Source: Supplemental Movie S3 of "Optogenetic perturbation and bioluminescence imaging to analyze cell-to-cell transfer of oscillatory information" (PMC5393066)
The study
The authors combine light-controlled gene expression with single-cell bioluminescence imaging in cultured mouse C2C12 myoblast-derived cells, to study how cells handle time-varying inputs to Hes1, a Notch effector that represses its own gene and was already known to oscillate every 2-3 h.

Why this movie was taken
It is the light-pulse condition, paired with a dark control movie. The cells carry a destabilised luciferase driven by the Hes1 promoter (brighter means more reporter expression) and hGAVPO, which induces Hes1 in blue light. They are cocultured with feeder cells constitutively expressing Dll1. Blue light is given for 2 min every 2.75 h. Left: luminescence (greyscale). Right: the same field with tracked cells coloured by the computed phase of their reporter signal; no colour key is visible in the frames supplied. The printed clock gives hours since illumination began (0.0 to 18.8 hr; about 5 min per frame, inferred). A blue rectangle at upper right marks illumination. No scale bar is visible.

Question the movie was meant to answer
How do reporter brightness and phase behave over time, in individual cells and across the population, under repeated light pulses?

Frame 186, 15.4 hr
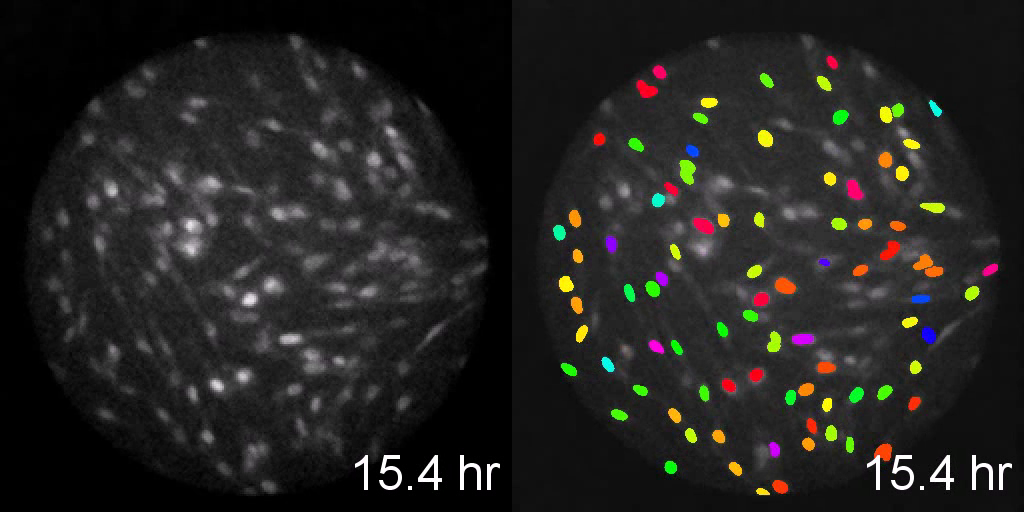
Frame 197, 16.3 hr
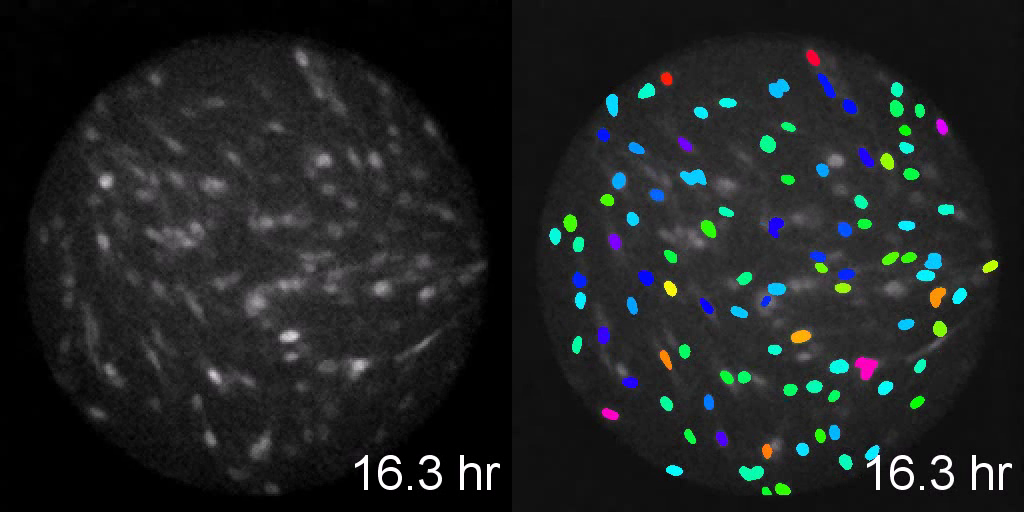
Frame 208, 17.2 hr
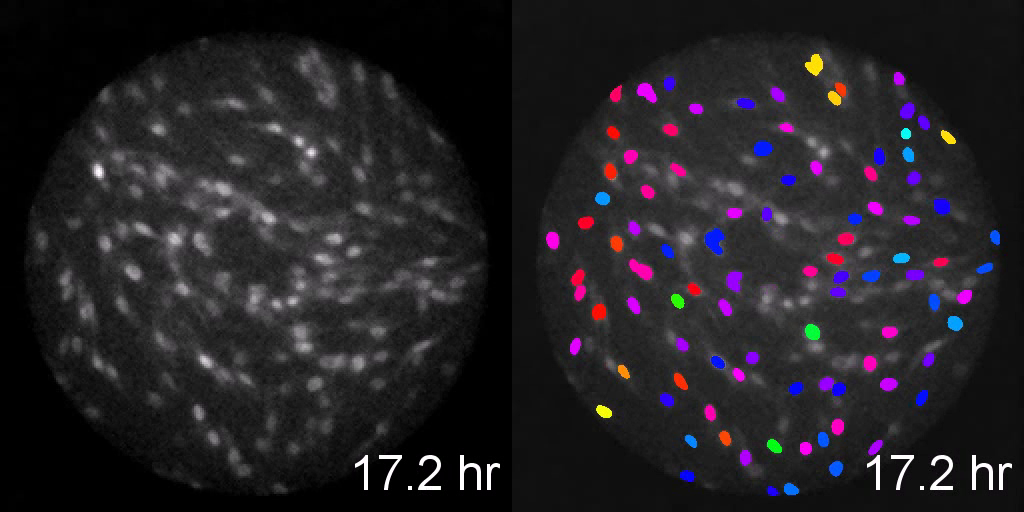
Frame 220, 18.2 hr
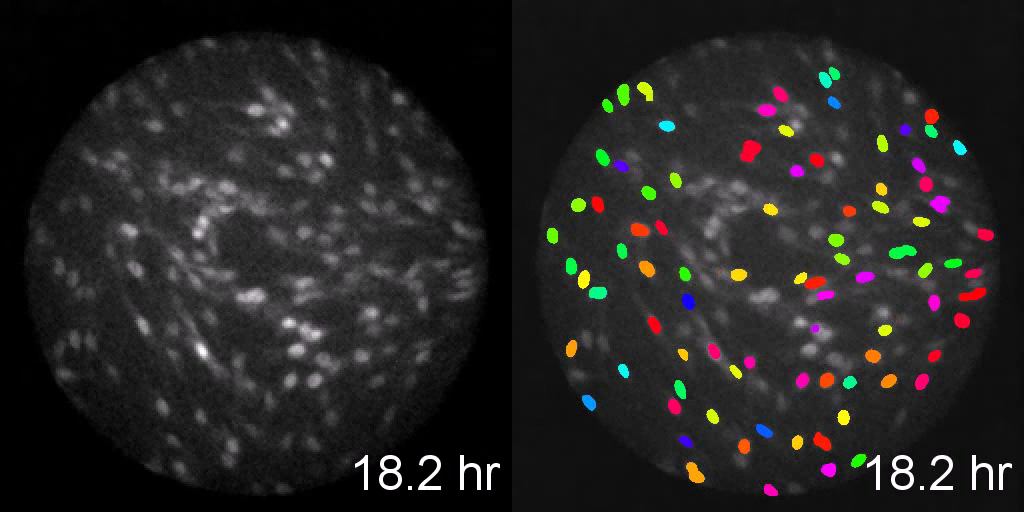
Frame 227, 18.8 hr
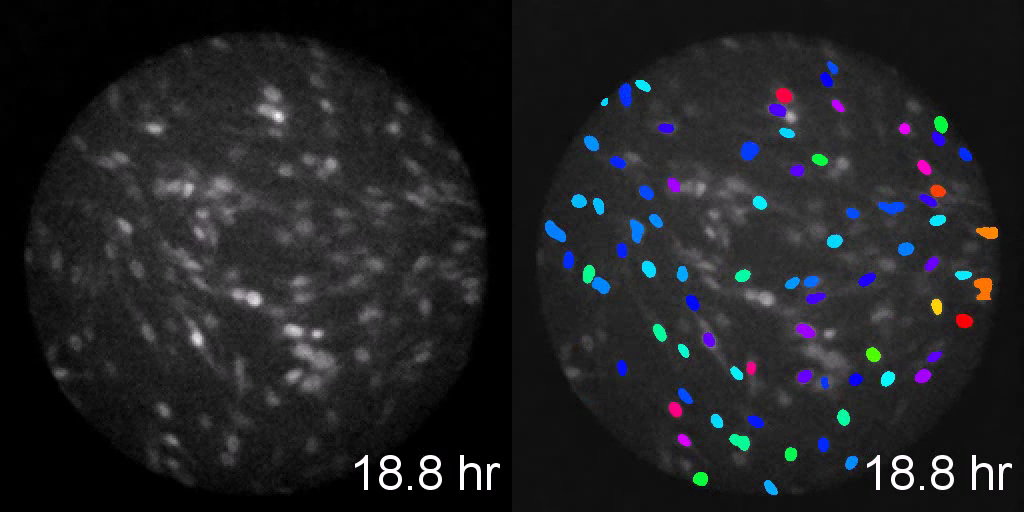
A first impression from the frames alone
Last cycle runs as a left-to-right phase gradient instead of one simultaneous burst. Frames show: at about 16.7 h many left-side cells have left the trough while many right-side cells are still in late decline or trough. At 17.2 h the left edge is near its peak while most of the right is in early rise. At 17.7 h the left is past its peak while the right is approaching it, and at 18.2 h the left is well into decline while many right-edge cells are near their peak. Luminescence agrees, thinning first on the left. The order holds over four sampled times, so the end-of-recording phase artefact cannot explain all of it. Inference: neighbours may share timing through Notch-Delta contact or a shared feeder environment, or light dose or density may differ across the field. All cells received the same pulse times, so light timing alone does not predict an ordered lag. If it is biological, tight global grouping could hide a travelling pattern.

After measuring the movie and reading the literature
Weak left-first timing bias, not a wave
In the last cycle of this light-driven culture, 19 of 27 tracked left-side cells ran ahead of the field average against 12 of 29 on the right, a weak trend within large cell-to-cell scatter that is also hinted at in some earlier cycles and may be chance.

These muscle-derived cells each run a Hes1 rhythm, and light every 2.75 h pulls them into step. The first reader saw the last rhythm pass from left to right. I read phase from colour, tracked cells, and timed peaks and troughs in the raw luminescence.

The claim fails its strictest test: allowing for the choice of cycle, the tilt has p 0.067 to 0.35, and no replicate dish exists. Still, a left-first tendency can be seen. In the last cycle 19 of 27 left tracks, 15 of 40 middle and 12 of 29 right tracks were ahead of the field, a mean lead of about 0.4 h left over right. Raw troughs fell at 16.08, 16.37 and 16.45 h and peaks at 17.41, 17.53 and 17.74 h from left to right, so the phase calculation did not create it.

It does not replace the shared burst. Position explains about 10% of the variation and removing the tilt lifts synchrony only from 0.61 to 0.65. Nor is it confined to the last cycle: troughs near 8 and 11 h lean the same way, those near 13.5 h do not, and cycle 1 has an equal tilt in another direction.

Chance is my leading reading, at about half. Lags persist in the same tracks into the next cycle (63 and 51 tracks), so an accidental imbalance would last. Three results go against me: one value per track from 6.5 h gives p 0.042, the right side slips later from about 13 h, and simulated independent oscillators reached so large a tilt in only 3.7% of runs. A real, slow regional difference is therefore possible, about one in three. Feeder position, light intensity and regional period could not be measured.

The proposed contact mechanism is not supported. Light does not drive the ligand here; constitutive feeders supply it. Close neighbours are not more alike in raw timing (134 trough pairs under 60 px, p 0.41), but this test would miss moderate sharing about half the time. Uneven light is unlikely, since the first pulse shows no left lead and a light-driven reporter peaks together across another dish. The pulsed sender-receiver dish shows no tilt while synchronised; sustained light gives 2 of 17 low p values with inconsistent direction otherwise.

The paper pools cells and never plots phase against position in the figures I opened. The nearest published pattern is the gradient that emerges in entrained segmentation-clock tissue (PMC9560162), which is organised and coupled.

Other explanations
(1) A slow, real regional difference in period or entrainment lag in this dish (feeders, density, cell state): about 34%. For: same sign in most late event sets; left phase nearly constant in the 2.75-h frame while right drifts later from about 13 to 17.5 h; trough order precedes the last pulse at 16.4 h; phase offsets are slightly alike within 100 px (p 0.044). Against: flat at 12-14.8 h; tracked density weakly related to time (rho +0.26 troughs, p 0.03; -0.12 peaks). Feeder positions, medium and natural period by region: untested, cannot be run from the movie.
(2) Uneven blue light or optics: about 9%. For: light came through the microscope excitation path. Against: the first pulse shows no left lead, and Movie 1 bands peak together. No light map, so untested in this dish.
(3) Travelling pattern by Notch-Delta contact: about 4%. For: ordered mean lag. Against: light does not drive Dll1 in this design, constitutive feeders do; near neighbours are not more alike in raw times (25 and 20 pairs under 30 px, p 0.92 and 0.74; 134 and 106 under 60 px, p 0.41 and 0.82). That test is weak: it finds strong local sharing (60% of variance) 85-98% of the time under 60 px but moderate sharing (30%) only 47-63%. It excludes strong, not weak, local coupling.
(4) Phase-processing end artefact as the whole effect: about 3%; raw troughs show the tilt.

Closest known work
Nearest opened: PMC9560162 (passages read). Mouse segmentation clock entrained by periodic Notch-inhibitor pulses; a spatial period gradient and phase waves emerge even after entrainment. Same: external pulses plus position-dependent phase. Different: coupled embryonic tissue with a known axis and an organised pattern. Left as new here, if real: a weak lag across a flat, mixed cell-line culture, cause unknown.
PMC11479589 (passages read): light pulses entrain a bacterial clock and detuned oscillators lock at a shifted phase. Same: how period differences become lags. Different: no spatial order, bacteria.
PMC5393066 (source, passages and figures): same movie, noisy phase model of independent cells, no position analysis.
PMC7984840 and PMC5869006: search abstracts only, not opened; coupled-tissue patterns. Searches for Hes1 and sender-receiver spatial phase in culture found no match.

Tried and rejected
End-of-record phase artefact as the whole cause: rejected, raw troughs near 16 h show the tilt. Edge or focus: radius unrelated to time, |rho| at most 0.07. Brightness: dimmer cells are later (rho -0.23 troughs, -0.32 peaks) and slightly commoner on the right (-0.23, -0.14); a possible confounder, not removed. Saturation 0.3% of pixels, text included. Untracked band fits: leftmost 0.75-0.97 h and rightmost 1.09-1.43 h in cycles 4-7, middle bands unordered; cells drift across bands. Positive controls: an injected 0.5 h per 400 px lag is found 73% of the time, 0.8 h 98%. My first draft used the neighbour test as strong evidence against contact signalling; its control shows it is weak.

